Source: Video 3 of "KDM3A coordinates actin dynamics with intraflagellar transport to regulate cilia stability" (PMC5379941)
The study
The authors use mouse and human cells with mutated KDM3A to ask whether this protein has a role in primary cilia, the actin cytoskeleton and intraflagellar transport, using fixed-cell staining, drugs, proteomics and live imaging.

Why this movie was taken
It is part of the live imaging of cilia over time, here in mouse embryonic fibroblasts. Left panel, labelled WT: wild-type cells. Right panel, labelled Kdm3a Hom: cells homozygous for a Kdm3a mutation, from the text the ΔJC deletion, which removes the catalytic JmjC domain. One greyscale fluorescence channel is shown. The marker is not stated for this movie; other live imaging in the paper uses the ciliary marker 5HT6-EGFP, so it is probably that. The culture medium is not stated for this movie; the accompanying text describes imaging during ciliary growth without serum. The printed clock runs from 0 to 165 min over 34 frames, about 5 min apart. No scale bar is visible.

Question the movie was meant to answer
How do individual cilia behave over time in wild-type and Kdm3a-mutant fibroblasts, and do the two differ?

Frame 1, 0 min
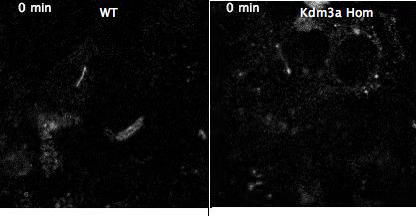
Each fibroblast can build one primary cilium, a membrane-covered rod of microtubules that grows from the mother centriole and serves as a signalling antenna. Intraflagellar transport (IFT) carries tubulin and other cargo to its tip and back, so length reflects a running balance of assembly and disassembly. In other cells, the actin network also limits ciliary growth and the delivery of vesicles and IFT proteins to the base. KDM3A could act on this system through gene expression or more directly on actin, and comparing wild-type cells with cells lacking its catalytic domain asks whether cilia then keep a stable length and form.

Both genotypes already have a cilium at the start. The wild-type cell carries a slim, evenly labelled rod, as expected if the marker is 5HT6-EGFP, a receptor that enriches in ciliary membrane. The broader bright band nearby is too thick for a single cilium in sharp focus; it may be one that moved during acquisition, or other labelled membrane. The mutant cilium lies beside a dark, round area, probably a nucleus, and its signal is faint along the shaft and concentrated at the ends, especially one. That could be cargo or membrane accumulating at a tip or base, but one frame cannot separate this from tilt or focus. Scattered puncta around the dark areas are probably marker in secretory or endocytic vesicles.

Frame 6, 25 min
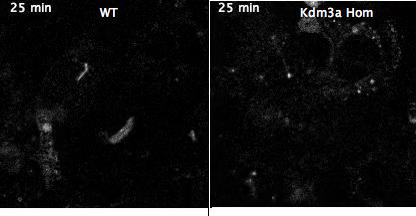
The two cilia are diverging. The wild-type cilium keeps roughly its length but does not stay straight, developing a bend near one end that becomes a short hook by 25 min. Without a visible pull on it, local force on the axoneme, from contact with the cell surface or fluid, is only a guess.

In the mutant, the two marked ends move apart steadily, by rather more than half, while the shaft between them dims. This could be axoneme growth exceeding disassembly, with the same label spread over a longer, thinner shaft, but a cilium tilting flatter, or a vesicle beside the far end drifting away, would look similar. The persistent bright end favours real enrichment of marker or membrane there, possibly from imbalanced delivery and retrieval.

A second mutant site is briefly active beside the other nucleus. At 10 min a thin line extends along the lower nuclear rim from one of two bright puncta, and the authors print "3" next to it. The line is gone by 15 min, and a short arc lies between the puncta at 20 min. A short cilium coming in and out of view would do this, but so would a membrane tubule or vesicles lining up.

The broad wild-type band keeps its width while drifting, so motion blur is unlikely; it is more probably another labelled membrane structure.

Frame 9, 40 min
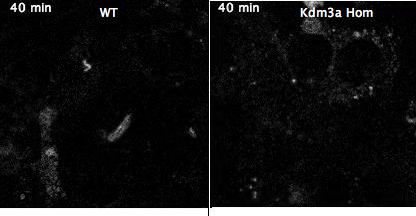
The wild-type cilium is folding up. Its hook relaxes into a gentle curve by 30 min, an S-shape follows at 35 min, and by 40 min it is a compact zigzag spanning roughly half its earlier end-to-end distance. The path along the folds shortens much less, so buckling or tilting explains this better than axoneme disassembly alone. Compression against the cell or in a membrane pocket, or a weakening axoneme, are guesses.

In the mutant, the bright end shifts farther from the faint end by 30 min, then the span roughly holds. A thin shaft joins both at 30 and 35 min, which favours one long, slender cilium over a drifting vesicle. Its fading at 40 min again could be focus. Marker remains concentrated at the bright end, though less intensely than at 25 min.

In a wild-type cell, a bright patch travels steadily along a broad labelled region, probably membrane moving within a cell process.

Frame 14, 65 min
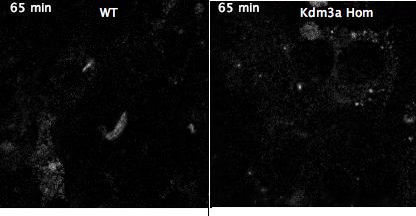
The wild-type cilium unfolds, so its zigzag was a reversible bend, not the start of collapse. It stays compact until about 50 min, becomes a comma with a bright head and thin tail at 55 min, and is a nearly straight, tapered rod by 65 min. An elastic axoneme springing back once a local load eased would produce this, though what loaded it is not visible. The rod is still shorter than at the start; some disassembly or tilt out of focus could explain that.

In the mutant, the faint far end is no longer distinguishable, while the bright end persists and becomes a short streak in a new orientation from 50 min, flickering between spot and streak. The cilium may have swung upright or shortened, or the bright part may have separated from it. This weakens the earlier reading of net growth.

In the labelled wild-type process, the bright membrane patch creeps on, more slowly by the end.

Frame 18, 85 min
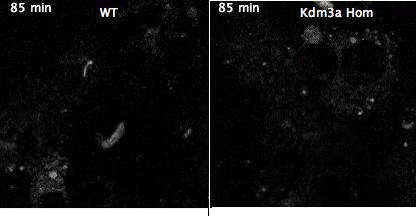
The wild-type cilium bends again without losing length. Its straightened rod gains a bright end by 70 min, crooks sharply there at 75 min, eases into a shallow arc at 80 min and is a slender curve with a hooked bright end at 85 min. Repeated bending and recovery supports a flexible axoneme under changing load; net disassembly is not evident here.

In the mutant, the bright end dims to a compact spot with no resolvable shaft. It shifts slightly, as do perinuclear puncta, so cell movement may carry it. A very short or upright cilium would look like this, but so would a vesicle, and loss of the cilium is not established.

The nearby wild-type cell withdraws its process: the tail thins through 75 min, then largely disappears, leaving a blunt edge. This resembles actomyosin-driven retraction in migrating fibroblasts. The bright membrane patch, earlier read as travelling within the process, may partly be moving with the cell, perhaps as a Golgi or endosomal cluster.

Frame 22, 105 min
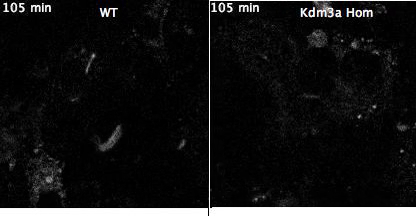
A mutant cell shows a cilium-like rod at the site of the bright end. By 90 min a short, thin rod lies where only a bright spot remained at 85 min, with one end at about the spot's position. This makes the vesicle reading of the spot less likely. The rod keeps its length for the next 10 min and is about a fifth longer, but much fainter, at 105 min.

Its abrupt return in one interval, followed by little change, suits an upright cilium tipping flat: label stacked into a spot would spread along a dimmer shaft. Rapid axoneme regrowth is the alternative, and the slight later lengthening could include real assembly. The rod is only about a third as long as the distance spanned by the early thin shaft at 40 min. Either the cilium shortened in between, or part of that shaft was not this cilium.

The authors print "1" beside the rod at 90 min. Since "3" appeared at a different mutant site at 10 min, the numbers run against time and probably name separate cilia, not successive events.

The wild-type cilium relaxes its hook and is straight from 95 min, at similar length, with one end still brighter: again flexing without disassembly.

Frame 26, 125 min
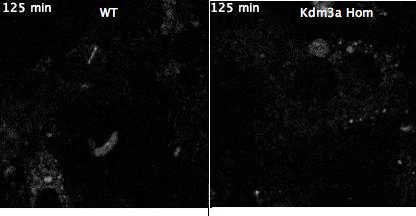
The mutant cell's cilium drops out of view while the wild-type cilium holds steady. The mutant rod, already dimming at 105 min, is a shorter, fainter smear at 110 min and cannot be found from 115 to 125 min. Tipping upright, my earlier explanation for its spot-like phase, fits less well now, because stacked label should leave a bright spot and none is evident there. The perinuclear vesicles stay sharp, so focus was not lost across the whole cell, but the cilium could have moved out of the focal plane on its own.

Otherwise the axoneme may have been resorbed, the cilium shed, or the marker withdrawn from its membrane. Rapid whole-cilium shedding is known in other mammalian cells, but no detached fragment is seen here. This cilium has reappeared before, so permanent loss is unproven.

The wild-type rod stays nearly straight, with one brighter end and only small length fluctuations, consistent with balanced assembly and disassembly.

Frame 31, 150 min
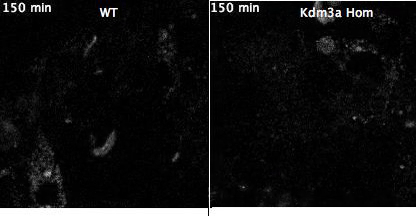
Another mutant site, well away from the nuclei and the first rod, briefly forms a rod, while the wild-type cilium persists. A cluster of labelled puncta has occupied this region since the start, with a short streak already at 20 min, so this is probably a separate cilium or membrane structure and not the first one returning. Its bright spot stays compact through 135 min. A faint line trails from it at 140 min, and a thin rod of about the first rod's length replaces it at 145 min, where the authors print "2", probably naming this cilium.

By 150 min the rod is gone and two separate spots remain, one near the rod's bright end and one beyond its other end. A cilium breaking up, or membrane pinching from its tip, would leave this; a tubule splitting into vesicles, or a cilium leaving focus beside an unrelated vesicle, could look the same. The first mutant site stays empty.

The wild-type rod dims around 140 min and partly recovers, keeping a similar length with a slight bend near its brighter end. A second, shorter wild-type rod, which appeared at 70 min near the withdrawing tail, keeps moving past the main cilium. It could be a short cilium carried by another migrating cell, or a vesicle. The cell that had withdrawn its process extends a tapered edge again, consistent with renewed protrusion, perhaps actin-driven.

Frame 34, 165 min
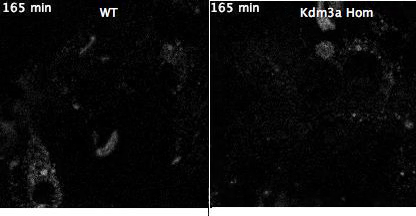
The wild-type cell keeps its cilium to the end, while the mutant cells show no clear new rod. The wild-type rod is visible at every time point and ends at its starting length, with one brighter end and a gentle bend there by 165 min, consistent with an axoneme whose assembly and disassembly stay balanced. Its total signal has fallen to a little over half, more than that of the broad band nearby, so bleaching alone may not explain it; marker leaving the membrane or a slight loss of focus could add to it. The shorter wild-type rod also persists and keeps moving.

In the mutant, the two spots left by the last rod continue to separate, their gap widening by nearly half between 150 and 165 min. That suits two independent pieces better than the two ends of one unseen shaft, without saying whether they are ciliary fragments or vesicles. A faint streak elsewhere at 155 min is too weak to call a cilium. Some perinuclear vesicles stay bright while others have faded, so a local focus change remains possible at the numbered sites.

Across the movie, one persistent wild-type cilium stands against three numbered mutant sites where rods come and go. This suggests, without proving, that losing KDM3A's catalytic domain makes cilia less stable, perhaps through altered actin or IFT; so few cilia cannot establish that.

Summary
A primary cilium is a microtubule axoneme wrapped in membrane. Its length reflects IFT-supported assembly balanced against disassembly, and actin influences both.

The wild-type cilium persists for all 165 min. It hooks by 25 min, folds into a zigzag at 40 min, unfolds by 65 min, bends again at 85 min and then stays nearly straight. It ends at its starting length, and its total signal was unchanged while it was most folded, so the compact phase was bending or tilt and not disassembly. Its signal then falls to a little over half by the end. A second, shorter wild-type rod, perhaps another cell's cilium, moves through the field from 70 min on. A neighbouring wild-type cell retracts a process around 75-85 min and later re-extends.

Three mutant sites carry printed numbers. At "3", a thin line beside a nucleus is seen at 10 min and is gone by 15 min. At "1", a long, dim shaft with a bright end becomes a spot by 85 min, shows a rod at 90-105 min and is gone by 115 min. At "2", among puncta present from the start, a rod appears near 140-145 min and is replaced by two spots that move apart from 150 min.

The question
The movie answers partly. The wild-type cilium is visible throughout (0, 40, 85, 125 and 165 min) and changes shape more than length, while rods at the numbered mutant sites are intermittent (10 min; 90-105 min; 140-145 min). The numbers run against time and sit at different places, so they probably name separate cilia. This fits less stable cilia without KDM3A's catalytic domain. A companion movie of human RPE1 cells points the same way: its printed counts are 5 of 5 stable cilia in parental cells and 4 of 10 in KDM3A-mutant cells. However, tilt, focus or loss of marker could also hide a cilium here, very few were followed, and the identity of sites 2 and 3 as cilia rests largely on the authors' labels. The movie cannot show whether altered actin, IFT or gene expression is responsible.

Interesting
1. The wild-type cilium folds to little more than half its span and recovers. This could mean an elastic axoneme under changing load from the cell surface or a membrane pocket. I am confident of the bending, but not of its cause. Three-dimensional imaging with a basal-body marker and actin label, with and without myosin inhibition, would test it.

2. The mutant shaft at site 1 thins as its ends move apart by more than half by 25 min, with marker concentrated at one end. Uneven IFT delivery and retrieval could draw out a thin, poorly supported extension, though tilt could mimic this; confidence is low. In a companion movie, mutant cilia also put out thin extensions with a bright tip. Co-imaging a tagged IFT protein, a basal-body marker and an axonemal marker would show which end it is and whether cargo accumulates.

3. The rod at site 2 gives way within 5 min to two separating spots. Breakage of the cilium is one reading, and a mutant cilium in a companion movie does lose a piece of its tip and later breaks into spots. Whole-cilium and partial shedding are known in other mammalian cells (PMC6699714). The two spots are clear, but their origin is not, since puncta were already there. Imaging a membrane marker with an axonemal marker every few seconds, through the full depth, would show whether axoneme is severed, membrane is shed, or vesicles simply pass.

